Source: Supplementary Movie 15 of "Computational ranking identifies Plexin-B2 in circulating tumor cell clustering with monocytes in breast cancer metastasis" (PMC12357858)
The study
The authors study circulating tumor cells, single and in groups, in breast cancer. They remove or reduce the transmembrane protein Plexin-B2 (PLXNB2) or its candidate partner SEMA4C in tumor cells, and film the cells in a live-cell imaging assay.

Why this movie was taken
It is the control condition (Control + siCon) of a four-condition set: control or PLXNB2-knockout MDA-MB-231 human triple-negative breast cancer cells, each given control siRNA (siCon) or SEMA4C siRNA. Here the cells have PLXNB2 and received control siRNA. According to the methods, 20,000 trypsinized cells, dispersed to single cells, are plated per well of a PolyHema-coated 96-well plate (kept in suspension) and imaged in an IncuCyte for up to 24 h. Single panel, green fluorescence marks tumor cells; the label is probably the Luc2-eGFP reporter, but is not stated for this movie. Ten frames; no clock is printed and the interval is not given. Scale bar 300 µm; field 1.70 x 1.27 mm.

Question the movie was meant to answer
How are control tumor cells distributed relative to one another over time in suspension?

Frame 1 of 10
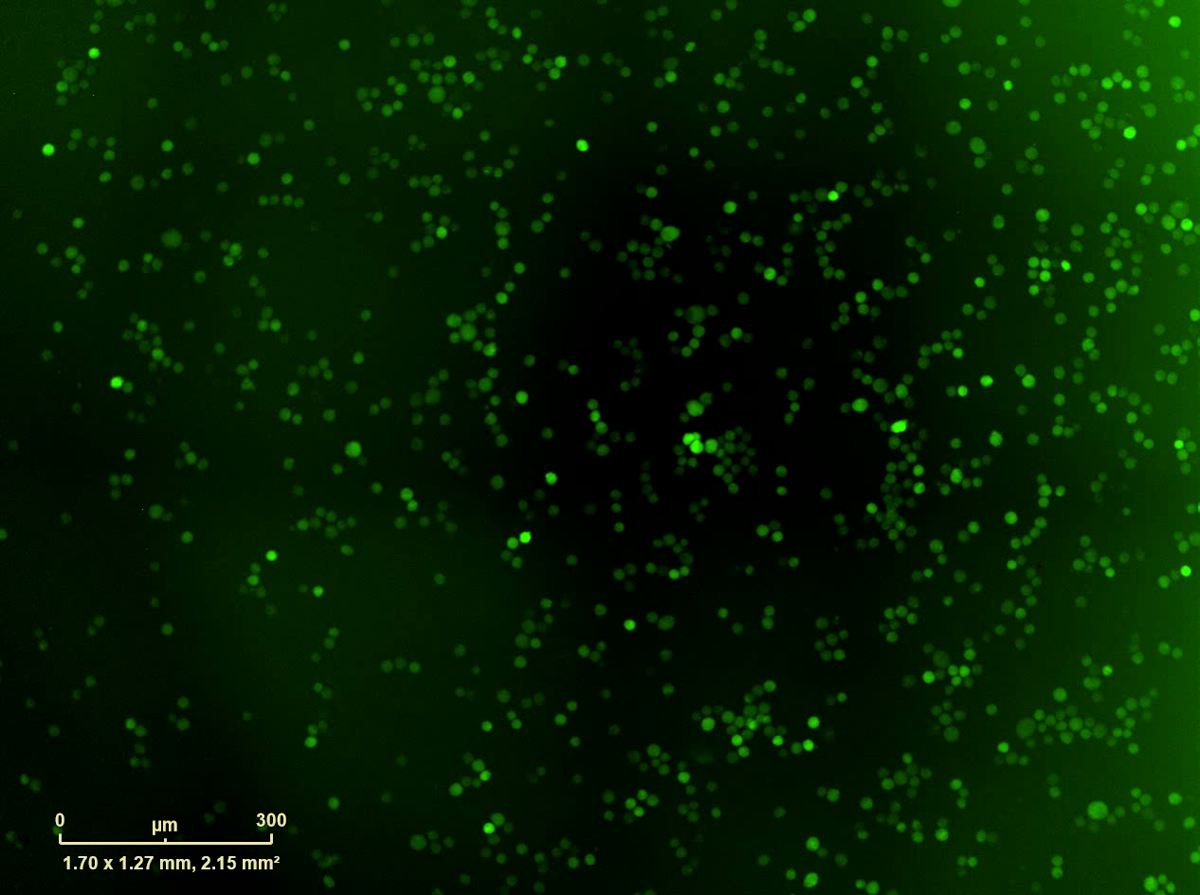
These MDA-MB-231 cells have just lost their matrix and many of their neighbours, so they resemble tumor cells newly released into blood. PolyHema denies their integrins a surface to grip, leaving cell-cell contact as the main adhesion available. This line is mesenchymal-like and known to have little E-cadherin, so any grouping must rely largely on other surface molecules. Plexin-B2 is a transmembrane receptor for class 4 semaphorins, including SEMA4C, and in other cells it signals through Rho- and Rap-family GTPases to the cytoskeleton and adhesion. In transfected fibroblasts it also binds itself between cells and moderately promotes aggregation (PMC1215486). Both proteins are expected in this control, which sets the baseline for how readily intact cells gather. Clustering matters because, in other work, tumor cell clusters survive detachment and seed metastases better than single cells.

At present the population is mainly dispersed, but not randomly so. Roughly half of the cells are separate, smooth spheres about 14-15 µm across, rounded as expected without spread adhesions. The rest lie in pairs, short chains and loose patches of fewer than about 20 cells, more grouped than a random scatter of the same density would be. Their individual outlines remain distinct, so these are probably neighbours that settled together or made early contacts, not compacted clusters. Trypsin has probably also clipped some surface proteins, which the cells would need to replace. Reporter level varies between cells, and a few larger ones may be polyploid or unresolved doublets.

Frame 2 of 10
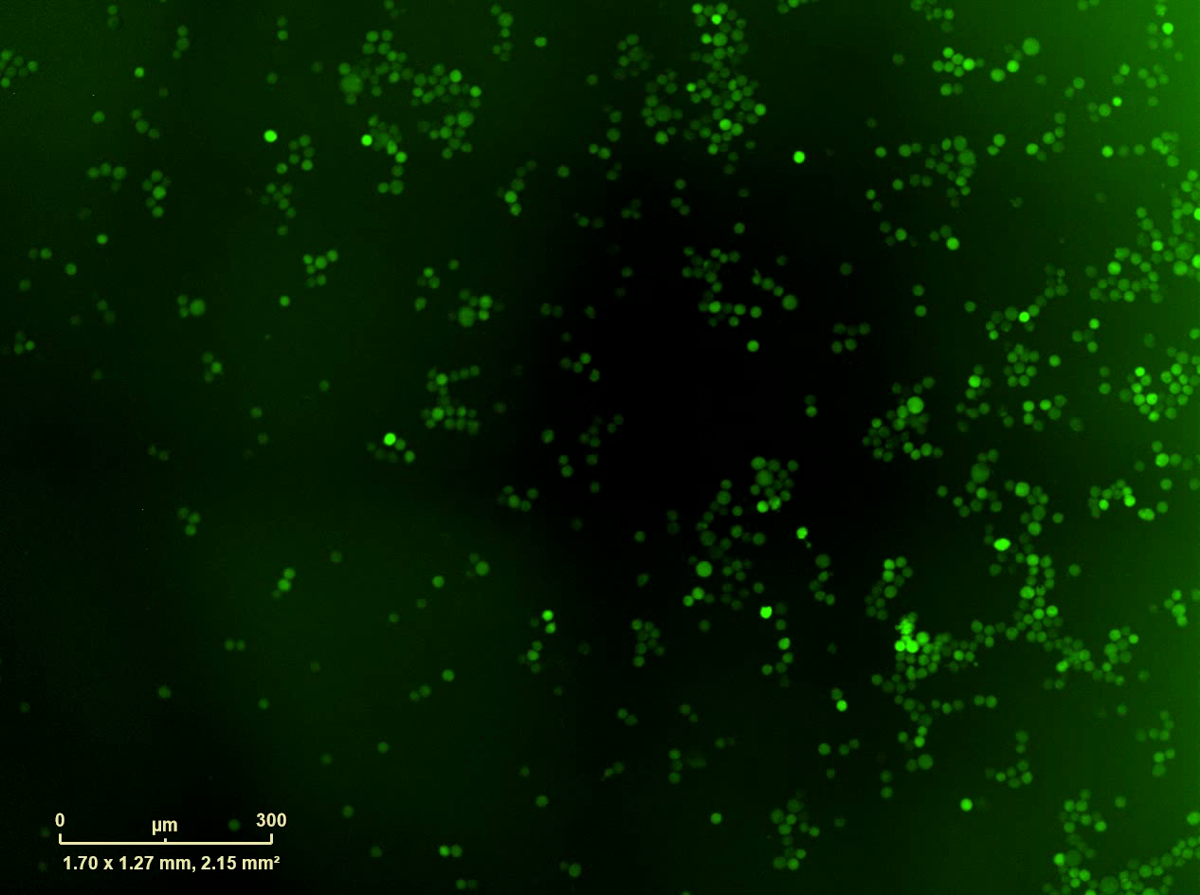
The tumor cells are gathering: many singles have joined rafts and branching chains, some holding dozens of cells, with open space between them. Transport probably does most of this work. Recognisable bright cells appear to have shifted roughly 200-400 µm the same way, those on the now sparse side travelling farther than those ahead, so the population is being squeezed together. Rounded cells without traction are unlikely to crawl like this. Convection or settling along an uneven well floor is more plausible, and it brings cells within reach of one another.

What happens on contact is the cells' own contribution. The open, branched chains suggest that cells stay roughly where they first touch, as expected if weak adhesion captures them, though crowding alone could look similar. Membranes have not visibly flattened against each other and outlines remain round, so the junctions and cortical tension needed for compaction are not yet evident. Plexin-B2 and SEMA4C could support this capture, but this control alone cannot show it.

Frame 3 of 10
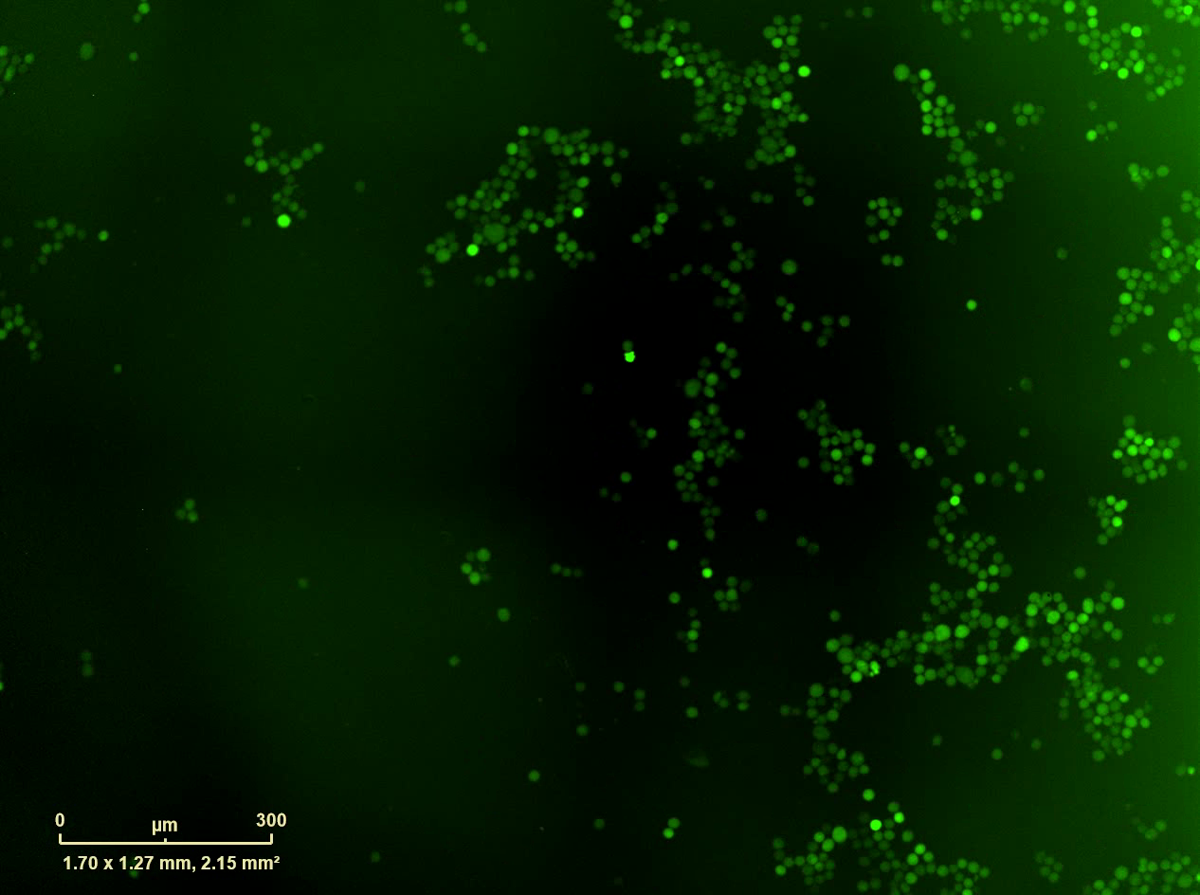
The tumor cells have moved from capturing singles to joining group with group. Several neighbouring patches at the upper left now appear to form one broad raft, and the chains at the lower right have drawn into a nearly continuous branched network. Fewer single cells remain and the gaps are wider, though cells crossing the field's edge could contribute.

Transport is no longer one shared drift. Recognisable bright cells seem to have moved about 100-200 µm in differing directions, while one trio has barely moved. Local flow or an uneven floor probably still carries the groups together, with contacts holding parts of them as they travel. Cells pulling on one another could add to this, but is not shown.

The rafts remain porous and mostly one cell thick with rounded outlines, so adhesion has connected cells without visible compaction. A few very bright, lobed bodies may be blebbing or dying cells, a possible cost of detachment, but most cells look intact.

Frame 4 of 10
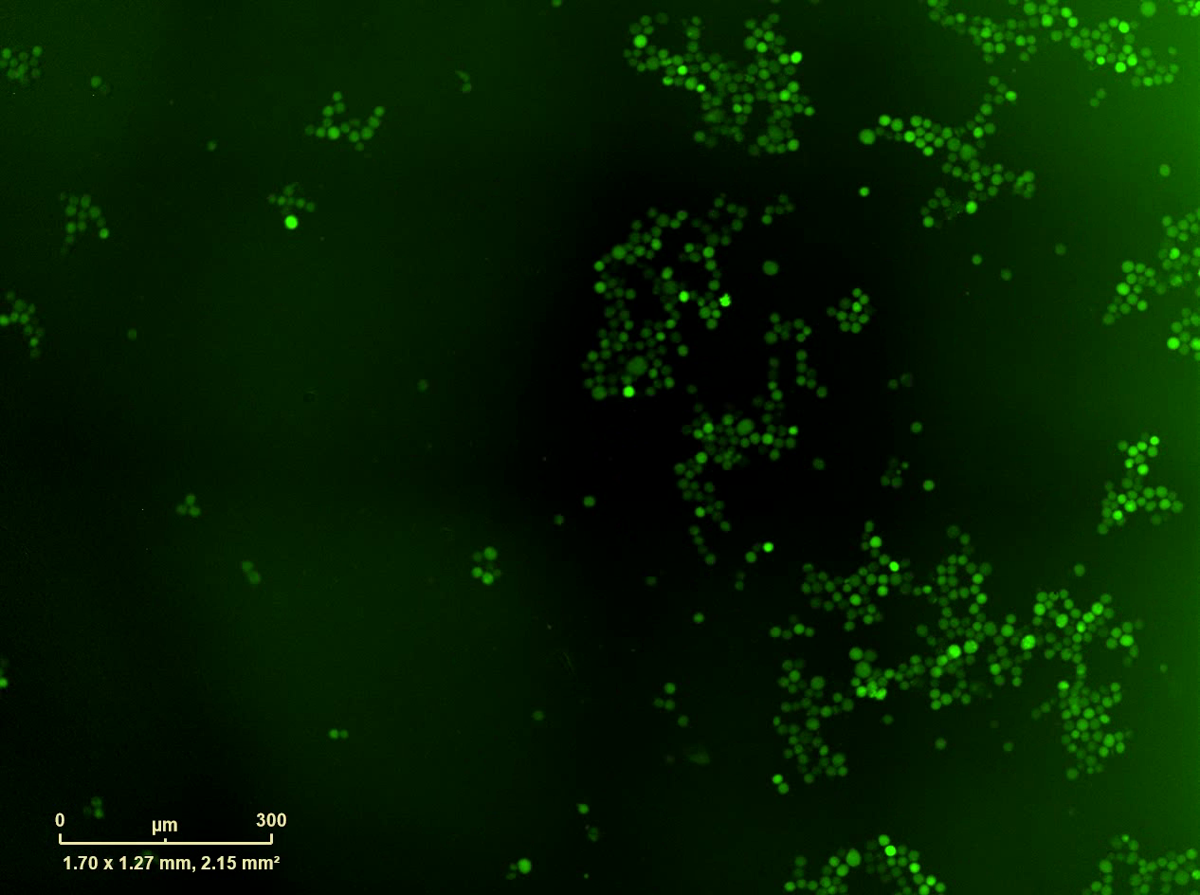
The tumor cells now show real cohesion: groups travel as units instead of breaking up. The upper-left raft of dozens of cells has moved roughly 240 µm toward the field's centre and turned by about 40 degrees. Recognisable bright and large cells within it keep nearly the same spacing, although the raft also changed outline, so it is cohesive but not rigid. Loosely crowded cells should shear apart during such a turn, so this supports adhesion over the crowding explanation I left open earlier, although shared flow could help keep them together.

The displacement itself is still probably passive, from convection or an uneven floor, since rafts lack traction here. As they meet, the central scattered cells have gathered into a branched group, and the lower-right network has gained a new upper branch.

Links appear flexible. A chain at the upper right has swung and shortened, and a small ring of cells has gathered into a rounder group, possibly early tightening. Cell outlines nonetheless stay round, with holes persisting in the rafts. Plexin-B2's share in this cohesion remains untested here.

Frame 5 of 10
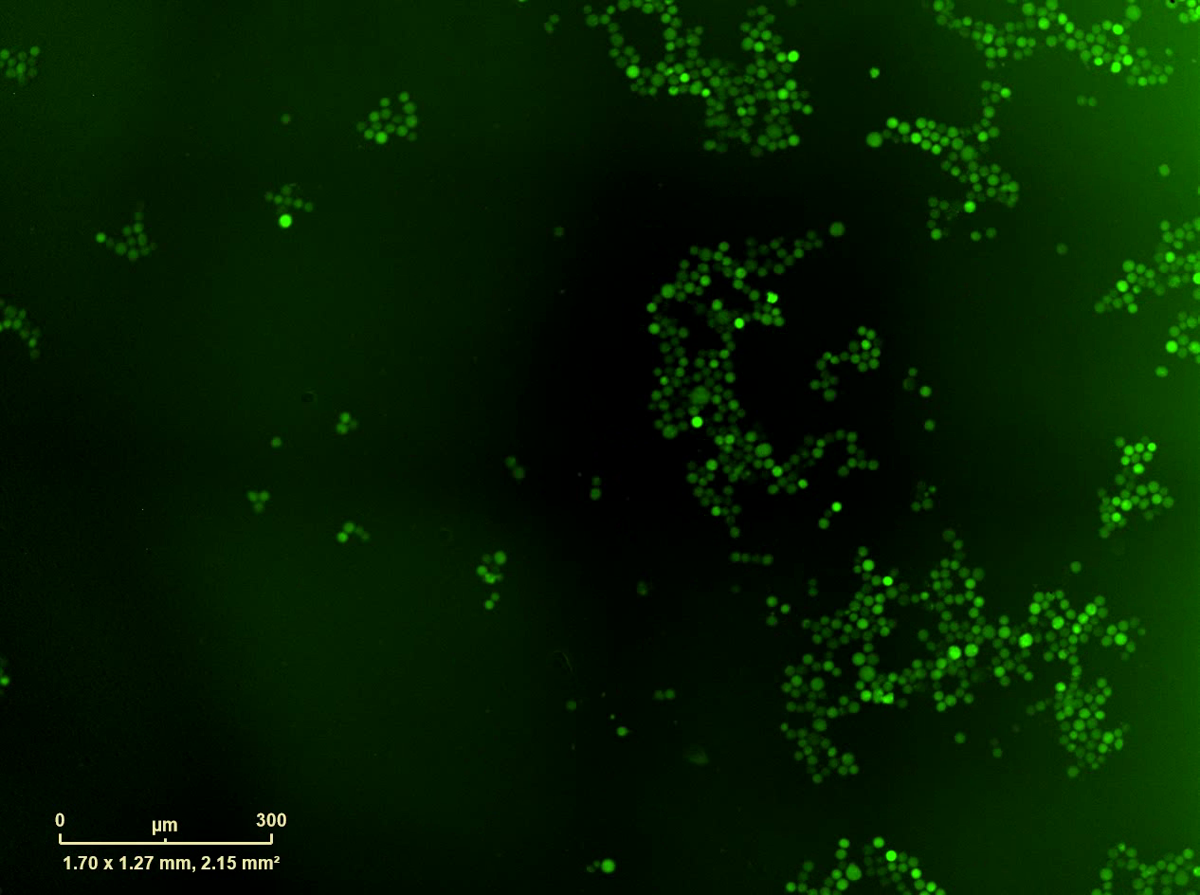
The tumor cells' rafts are now docking onto one another. The large raft moved roughly 100 µm toward the central branched group, which shifted only about half as far, and the two met to form one curved sheet. Their recognisable bright and large cells remain beside familiar neighbours, so contact joined the groups at their edges without mixing them. Passive transport probably still closed the gap, because the lower-right network hardly moved.

Contacts appear to act as hinges as well as links. One side arm of the central group has swung outward, and part of that branch seems to have broken away and joined the small rounded group nearby. Cohesion is therefore incomplete: some single-file links probably fail under shear, while cells with several neighbours hold.

At the upper left, an open chain has folded into a compact patch, perhaps because flexible links let cells gain more contacts. Outlines remain round, so tension-driven compaction is still not shown.

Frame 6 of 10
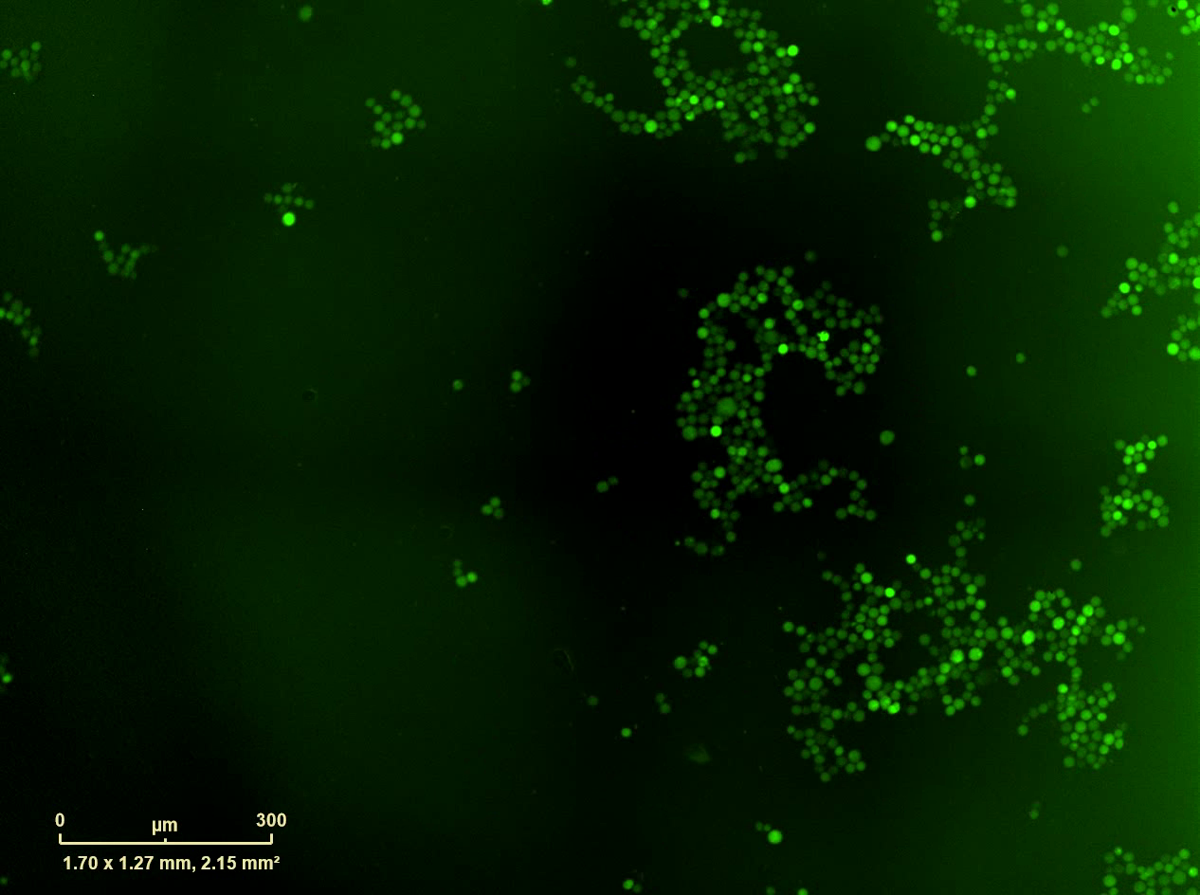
The tumor cells' large sheet has swung as a unit and captured the small group beside it, so both loss and recapture of cells are part of this clustering. Recognisable bright cells keep almost the same spacing while the sheet's body turns by roughly 15-18 degrees; its upper end moves about 90 µm and the part lower down only about 30 µm. That coherent turn again fits cohesive contacts carrying a passive, probably flow-driven motion. The sheet's upper arm folded toward the neighbouring group, and together they now form a broad lobe. The large cell at that arm's tip is gone. A similar large single now lies about 300 µm away, beyond the lower arm; it may be that cell, shed and carried off, but the identity is a guess.

The top raft shows the same hinge behaviour, with one side arm swinging while its opposite edge stays put. Small trios on the sparse side appear to have drifted toward the centre intact, suggesting even minimal contacts can hold. The lower-right network is nearly stationary, and round outlines and open holes still argue against strong compaction.

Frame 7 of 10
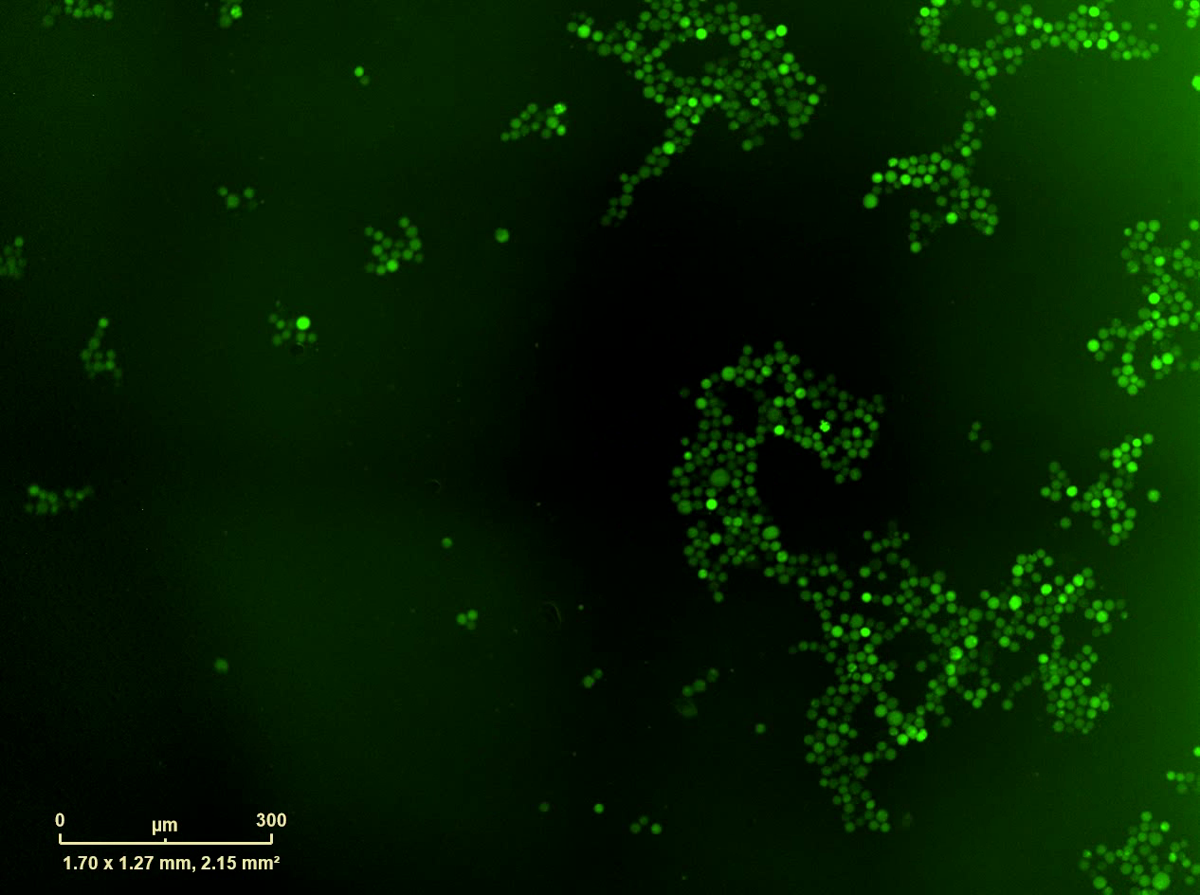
The tumor cells' two largest assemblies have now linked into one continuous, still open structure, the biggest joining so far. Debris fixed to the well floor shows that the field of view itself shifted by about 65 µm in this interval, so distances here are relative to the floor. The C-shaped sheet travelled about 165 µm almost without turning, its bright and large cells keeping their spacing, and its lower arm met the top of the lower-right network. That network is no longer stationary: its near side swung about 145 µm, largely in the sheet's direction, and turned by roughly 30 degrees, while its far side hardly moved. The network therefore bent instead of rotating as a whole. The sheet may have pushed it through the new contact, though flow acting mainly on the near side would do the same.

Transport is again largely shared. Small clusters on the sparse side drifted roughly 210-250 µm the same way as the sheet and mostly stayed recognisable, which fits passive carriage of groups held by their contacts. A disturbance of the plate when the field shifted could have stirred the medium, but this is a guess. A long side arm of the top raft swung sharply without detaching, and the narrow chain at the upper right held as its lower group moved. Some slender links therefore tolerate bending. Round outlines and persistent holes show growth by docking, without clear compaction.

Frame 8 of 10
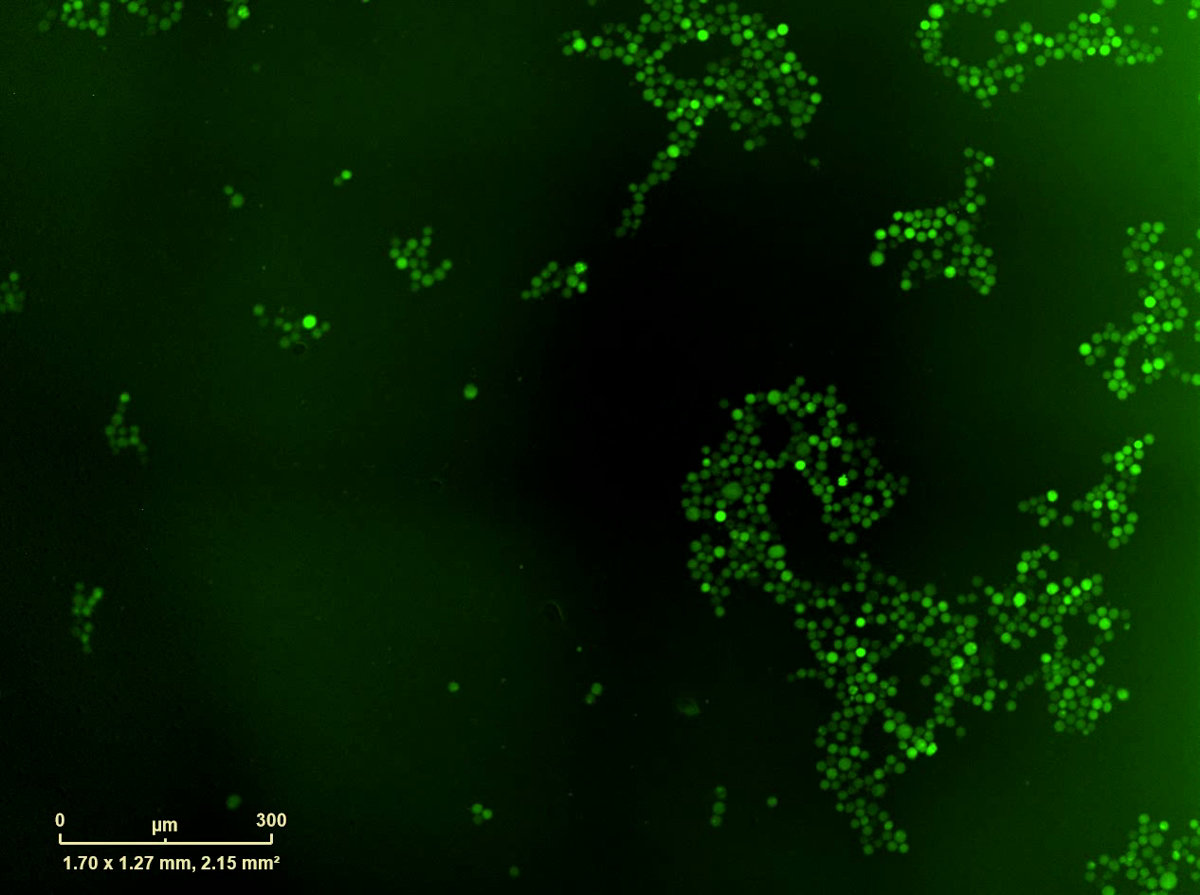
The tumor cells' cohesion reached its limit at a narrow link: the upper-right chain, which held through the last interval, has parted, leaving a gap of roughly 75 µm. The lower group moved away by about 80 µm in near-original arrangement, keeping a stalk of chain cells. Failure at a one- or two-cell bridge, while the wider patches stay whole, suggests that the number of contacts per cell sets how much pull a link can bear.

The large joined structure meanwhile held. Its C-shaped sheet's upper arm swung roughly 15-20 degrees and up to 80 µm, the lower part only about 25 µm, so the sheet flexed and its free tip now nearly meets the lower-right network. Closing would enclose a ring.

Transport still looks passive but is uneven: many small clusters and singles travelled 120-230 µm the same way, while two clusters among them barely shifted, perhaps snagged. Outlines remain round, without clear compaction.

